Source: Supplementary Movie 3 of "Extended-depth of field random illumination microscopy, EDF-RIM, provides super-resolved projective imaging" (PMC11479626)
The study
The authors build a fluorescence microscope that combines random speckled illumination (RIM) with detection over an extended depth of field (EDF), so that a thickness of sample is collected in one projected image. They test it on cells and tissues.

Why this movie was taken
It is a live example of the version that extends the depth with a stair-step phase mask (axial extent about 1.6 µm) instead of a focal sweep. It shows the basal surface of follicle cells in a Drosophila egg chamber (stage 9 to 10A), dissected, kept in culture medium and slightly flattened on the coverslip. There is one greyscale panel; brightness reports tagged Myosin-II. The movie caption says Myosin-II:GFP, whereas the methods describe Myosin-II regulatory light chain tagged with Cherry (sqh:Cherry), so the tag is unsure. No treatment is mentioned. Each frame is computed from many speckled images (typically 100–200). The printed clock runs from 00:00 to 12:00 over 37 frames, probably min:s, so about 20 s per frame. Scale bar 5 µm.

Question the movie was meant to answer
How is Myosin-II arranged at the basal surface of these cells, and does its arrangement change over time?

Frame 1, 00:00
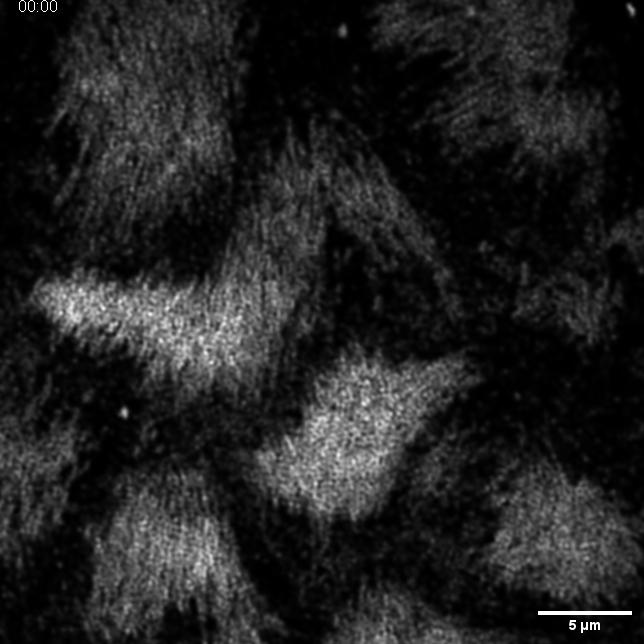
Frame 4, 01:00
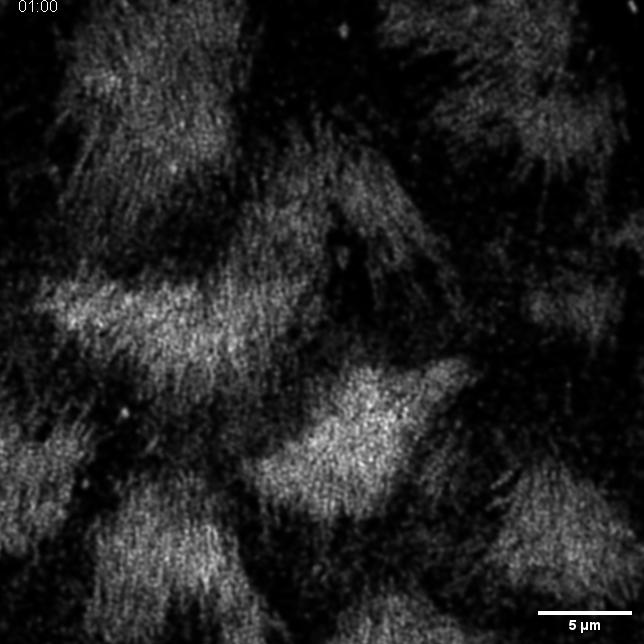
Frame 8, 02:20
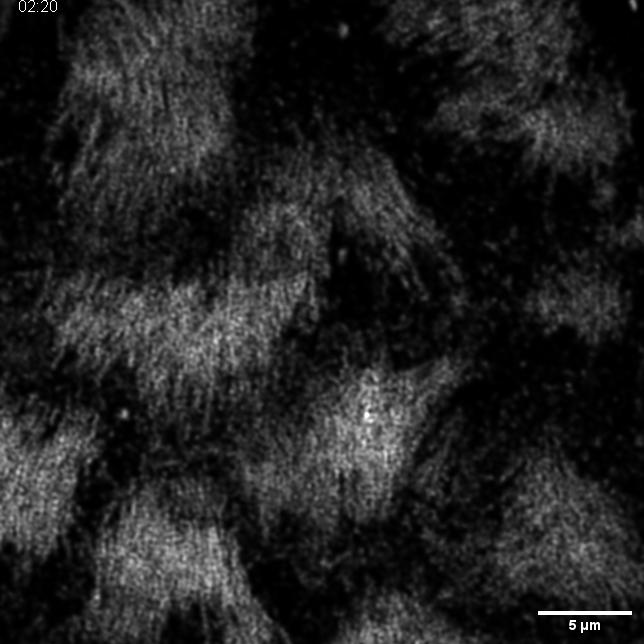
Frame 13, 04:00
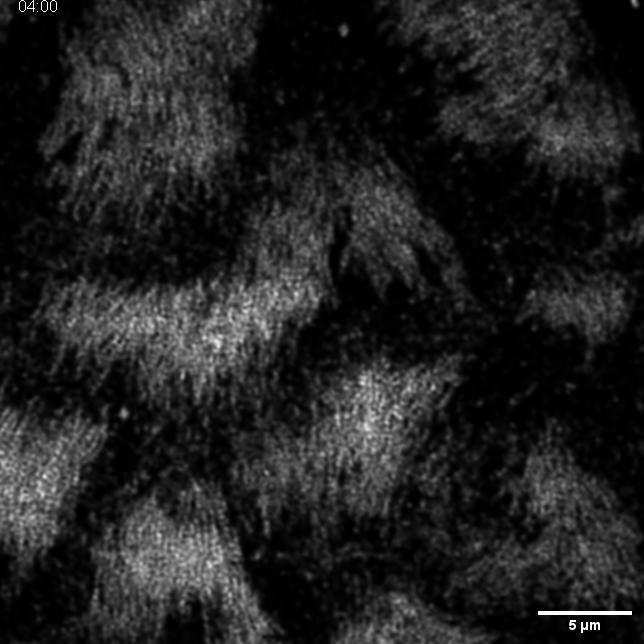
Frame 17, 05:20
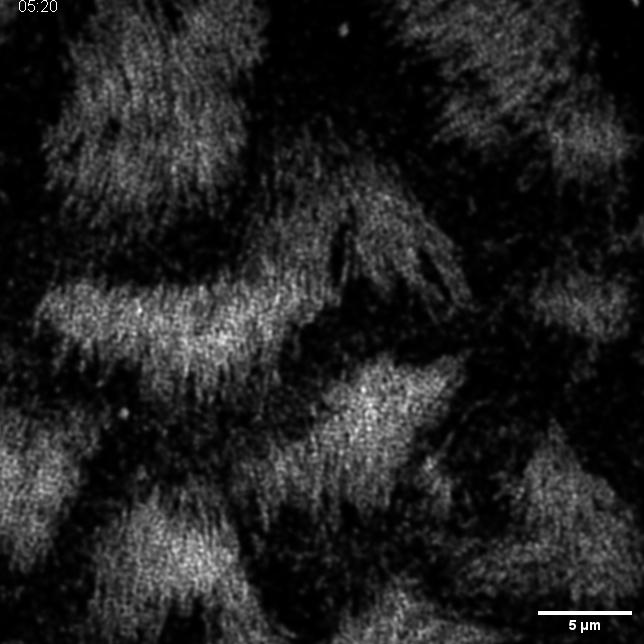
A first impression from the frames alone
Nearby cortical patches form an antiphase pattern rather than random phases. Seen: the left-edge cell is low at 00:00, high near 03:40, low near 07:20 and high at 12:00. The far left end of the band beside it and the central cell's lower-left lobe do roughly the reverse, high, low, partly or fully recovered, low. The right part of the band roughly follows the left-edge cell. Established: pulses are described as out of step between cells. Inference: near-opposite phases in neighbouring patches could mean mechanical coupling, where one patch contracts while its neighbour is stretched. The constant overall brightness of the movie biases regions toward apparent anticorrelation, so this is only suggestive.

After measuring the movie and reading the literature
Neighbouring cells' myosin pulses show no antiphase rule
In one 12-minute movie of a fly egg chamber, one cell and the tip of a nearby myosin band brighten and dim almost oppositely, but only 2 of 10 neighbouring cell pairs are in antiphase, so the movie shows no general rule of opposed neighbours.

What counts against a general antiphase pattern comes first: in the single testable movie, 2 of 10 neighbouring cell pairs are in antiphase, against 12 of 26 non-neighbouring pairs. The tests that would settle the mechanism (raw intensities, longer recordings, a membrane marker, ablation) cannot be run here.

Seen: the basal myosin bundles of these follicle cells brighten and dim over several minutes. The left-edge cell goes 41, 84, 51, 86, while the nearby band end goes 99, 59, 84, 53. Their correlation is -0.93. It survives moving the boxes, holds in both halves of the movie and survives detrending (-0.93). It is not a display effect: a fixed total would force about 3.6% change against a 64% swing, and the ratio of the two runs between 0.41 and 1.61. The band end is narrow when bright (r = -0.83), so edge movement contributes; with integrated signal the opposition is -0.71.

The other named regions fit less well. The central cell's lower-left lobe falls from 90 to 53 and barely recovers, to 59. The right part of the band follows the left-edge cell only about 100 s later.

Across the field, neighbours average r = +0.09 and other pairs -0.01 (permutation p = 0.69), and fibre direction makes no difference. Detrended, neighbours average +0.27 and others -0.23, the reverse of antiphase. The adjacency test finds simulated inhibitory coupling 69-87% of the time, so weak or single-contact coupling could be missed. Correlations as extreme as -0.96 and +0.93 occur between regions chosen without regard to contact, and surrogates give roughly a 46% chance of one pair this extreme among 66.

One result goes the other way: at the facing edges of neighbours, the mean r is -0.25, with 7 of 10 negative, against 0.02 for non-neighbours. Only 1 of 10 is strong, no significance was tested, and an edge advancing while the facing edge retreats could give this sign. The named pair, taken alone, is also unusual (p about 0.006 before selection).

Inferred: largely independent, out-of-step pulses, with one conspicuous opposed pair. Coupling by stretch is untested. The source paper uses this movie for mini-filament imaging and plots no pulse timing. Published work gives a period near 7 min not controlled by tension, calls the pulses asynchronous, and says neighbour coupling is unclear. Movie 4, the only other movie opened, has no neighbouring pulsing cells.

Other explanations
1. Antiphase coupling at some contacts (about 12%). For: r = -0.93 at near-zero lag, band end wide while left cell is bright; a second whole-cell pair, central-bottom, is 165 degrees apart (detrended r -0.85, but +0.09 at the facing edges); facing edges average -0.25. Against: 8 of 10 neighbour pairs are not in antiphase, left-bottom (+0.61) and lower-right/bottom-middle (+0.80) being in step; no orientation effect; published evidence that cortical tension does not control the oscillation. Cause is untested: nothing here perturbs a cell.
2. Edges sliding across fixed patches: one edge advances as the other retreats, giving opposite signs. Contributes to the size of the effect: integrated r is -0.71, not -0.93, and the band's lower edge correlates positively with the left cell as the band widens. May explain the negative facing edges (inference, untested).
3. Artefact of constant overall brightness as sole cause (about 3%). For: frame mean falls only 1.6%, against about 16% in Movie 4. Against: a fixed total forces about 3.6% against a 64% swing; the ratio of the two regions, immune to shared gain, runs 0.41, 1.36, 0.62, 1.61. Undoing a 30% bleach correction lowers raw r to -0.47, but detrended r stays -0.93, so only the slow trend is sensitive.
4. Drift or focus (about 2%). The two bright spots move by at most about 3 px while band edges move by tens, and regions change in opposite directions.

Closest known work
Nearest: PMC7961075 (opened, passages), review: MyoII oscillations in follicle cells appear asynchronous (citing He et al. 2010), and it is not clear whether neighbouring cells' oscillations are coupled. Same phenomenon; poses the question, claims no antiphase. What is left as new here: only one strongly opposed pair in one movie.
PMC5865161 (opened, passages): period about 7 min from a ROCK/myosin phosphatase oscillator, not controlled by cortical tension. Same cells; no neighbour phase in passages read.
PMC4759631 (opened, passages): basal oscillations and phosphatase; asynchronous in the premature (S6) case.
PMC7174421 (opened, passages): cells linked by filopodia along dorsal-ventral axis; names Myo-II phase waves as future work. A possible coupling route, not antiphase.
PMC5399299, PMC11001887, PMC3174941, all opened, passages: no neighbour antiphase found there.
Not read: He et al. 2010 (not returned) and the mechanochemical follicle cell model paper (not found), which might address neighbour timing.

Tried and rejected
Rejected as full cause: global brightness normalisation; drift. No antiphase structure with distance, fibre orientation or whole-cell adjacency. Sinusoid phases at 7, 8, 8.5 and 9 min. Surrogates. The positive control crashed in a check and was rerun in a check. Limits: cells assigned by hand-placed seeds since no membrane marker is shown; neighbour means patch centres within 6.5 um, and bottom-middle and central may not touch; band and roof may be one cell or two; 8-bit display data; about 1.5 cycles.

